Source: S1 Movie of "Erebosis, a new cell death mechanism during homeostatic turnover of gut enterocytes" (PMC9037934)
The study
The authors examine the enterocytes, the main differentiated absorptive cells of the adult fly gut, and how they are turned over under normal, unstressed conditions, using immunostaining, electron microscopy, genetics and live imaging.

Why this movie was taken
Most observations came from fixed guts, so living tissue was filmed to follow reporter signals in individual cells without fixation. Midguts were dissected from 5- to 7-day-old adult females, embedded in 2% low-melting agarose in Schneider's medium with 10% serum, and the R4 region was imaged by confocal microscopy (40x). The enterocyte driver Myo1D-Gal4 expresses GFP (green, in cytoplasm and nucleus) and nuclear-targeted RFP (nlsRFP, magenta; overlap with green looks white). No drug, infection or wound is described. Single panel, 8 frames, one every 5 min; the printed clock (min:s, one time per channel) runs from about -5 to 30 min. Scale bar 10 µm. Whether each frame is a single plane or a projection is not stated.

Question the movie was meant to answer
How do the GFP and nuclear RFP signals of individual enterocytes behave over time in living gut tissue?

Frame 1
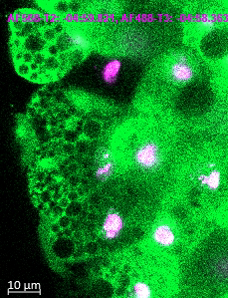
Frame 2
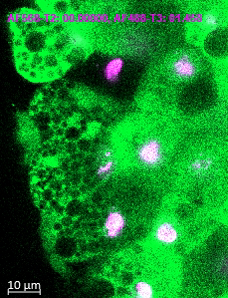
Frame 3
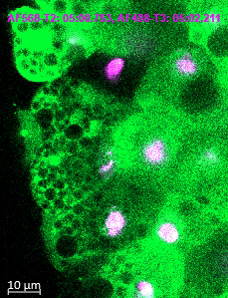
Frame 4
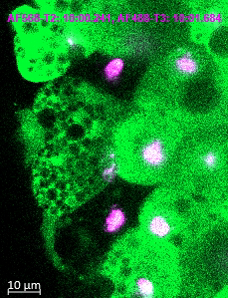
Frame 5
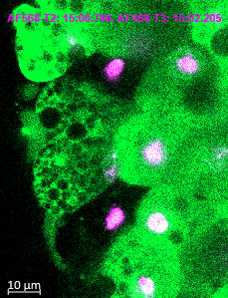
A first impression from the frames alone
Both GFP-poor cells may be capped at the free edge by GFP-positive neighbours. A thin GFP-positive strip outlines the outer side of the second cell. It is present before the loss and survives it, so it probably belongs to a separate, intact cytoplasm. At the first GFP-poor cell, the bulging and vacuole-rich cells close toward each other, and from frame 5 a GFP-containing lobe fills the notch between them. Neighbours might wrap or seal failing cells before they are removed, preserving the barrier. Which face (apical or basal) the free edge represents is unknown, and the strip's continuity is uncertain.

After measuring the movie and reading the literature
Thin green strip survives beside one fading cell
When one fly gut cell abruptly loses its green marker, a 2–3 micrometre strip along its outer side stays green, which suggests (in this 1 cell) that the strip is separate cytoplasm, but it covers only part of the edge and does not advance, so the movie does not show neighbours sealing a failing cell.

What cannot be tested comes first: there is no membrane label, z-stack, leak assay or second movie, so the strip's owner, the face it lies on and any barrier role remain untested. Two tests that could be run, full coverage and advance after the loss, came out against capping.

One enterocyte ("cell 2") loses its cytoplasmic GFP between frames 3 and 4; another ("cell 1") is already dark. A green strip 2.5–3 µm thick persists outside cell 2. Its GFP hardly changes across the loss (104 to 101), while the cell interior falls from 99 to 36 and then about 20. Pixel by pixel, the outer ~8 px stay the same and only deeper pixels darken. A bright line on cell 2's lower border falls from 158 to 50 at the same moment, so a thin border band does not automatically keep its GFP. Since soluble GFP should mix within one cytoplasm, the strip is probably separate cytoplasm. That is inference from 1 loss event.

Several results weaken it. No boundary between strip and cell is resolved before the loss. The strip looks joined to the vacuole-rich cell, but two clearly different touching cells look equally joined by the same measure, so this says nothing about ownership. The two also move differently, and the strip dims 10–15% and narrows later.

"Capped" is too strong. The strip stops 6–8 µm short of the next green cell and does not advance during the following 20 min. At cell 1, the two flanking cells already touch in frame 1. The lobe that appears in frame 5 is real (7 to 66 to 92) but lies outside that closed contact, and it looks like a bleb already present below it. Counts: strip at 1 of 2 cells, complete cap at 0 of 2, advancing cap at 0 of 2.

The source paper already states that neighbours protrude toward erebotic cells. Its fixed side views show these cells low and without a visible green layer above, and its model leaves them open to the lumen; this does not exclude a basal or transient strip. It suggests a barrier role for the dying cell itself. Neighbour sealing is established in MDCK monolayers and by ring closure in fly midgut.

Verdict: the strip's persistence is real; separate cytoplasm is likely; sealing by neighbours is not shown. What is left as new is one partial strip at one cell, so interest is low.

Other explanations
1. Cell 2's own cortex, or cytoplasm trapped outside its vacuole. For: no boundary seen before the loss; the strip borders a very dark round region (about 7 against about 20 elsewhere in the cell). Against: the other visible border of cell 2 lost GFP at once; soluble GFP should mix. About 20–25%.
2. Which separate cell: an unrelated thin cell or folded tissue rather than the vacuole-rich neighbour. For: different motion, plane or projection unstated. Against: no visible dark border, but that is uninformative by control. About 30%, a subset of the 70%.
3. Active wrapping triggered by the failing cell. For: the paper says neighbours often protrude toward erebotic cells; a lobe appears in frame 5. Against: signal at the strip unchanged before and after, end does not advance (0 of 2 cells), lobe lies outside a closed contact beside a cell dark since frame 1. About 7%.
4. Saturation, bleaching or splice. Against: strip unsaturated, background flat, other cells do not fall together. Under 3%.

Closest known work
Nearest: PMC9037934 (source, opened). Same: same cells, and neighbours protruding toward erebotic cells is already stated. Differs: no thin outer strip or sealing described. Left as new: only that, in 1 cell, a thin GFP-positive strip at the free edge keeps its GFP through the loss.
PMC7810754 (opened at passages): MDCK neighbours extend basal lamellipodia that seal under an apoptotic cell in about 30 min. Same idea of neighbour sealing; differs in system, death type, and in showing an active advance, which is absent here.
PMC6277200 (opened at passages): midgut enterocyte extrusion by closure of a junctional ring, said to preserve the barrier; a different geometry.
PMC9545526 (opened at passages): mature enterocytes overlie integrating enteroblasts with junctions closed; overlap between cells is normal, no death involved.
PMC13489435, PMC13462174 (opened by keyword): no capping passage in the text returned. PMC9041755: no match.

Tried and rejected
Complete cap: rejected, 6–8 µm opening. Newly extended strip: rejected, no advance. Lobe closing a gap at cell 1: rejected, contact closed in frame 1. Saturation or bleaching: rejected. Continuity as proof that the strip belongs to the vacuole-rich cell: withdrawn, two known separate cells give the same value. Resolving a strip boundary before the loss: failed. Edge sharpness of the lobe: too noisy, no conclusion. Lobe timing relative to cell 2: not treated as linked, about 40 µm away, n = 1.

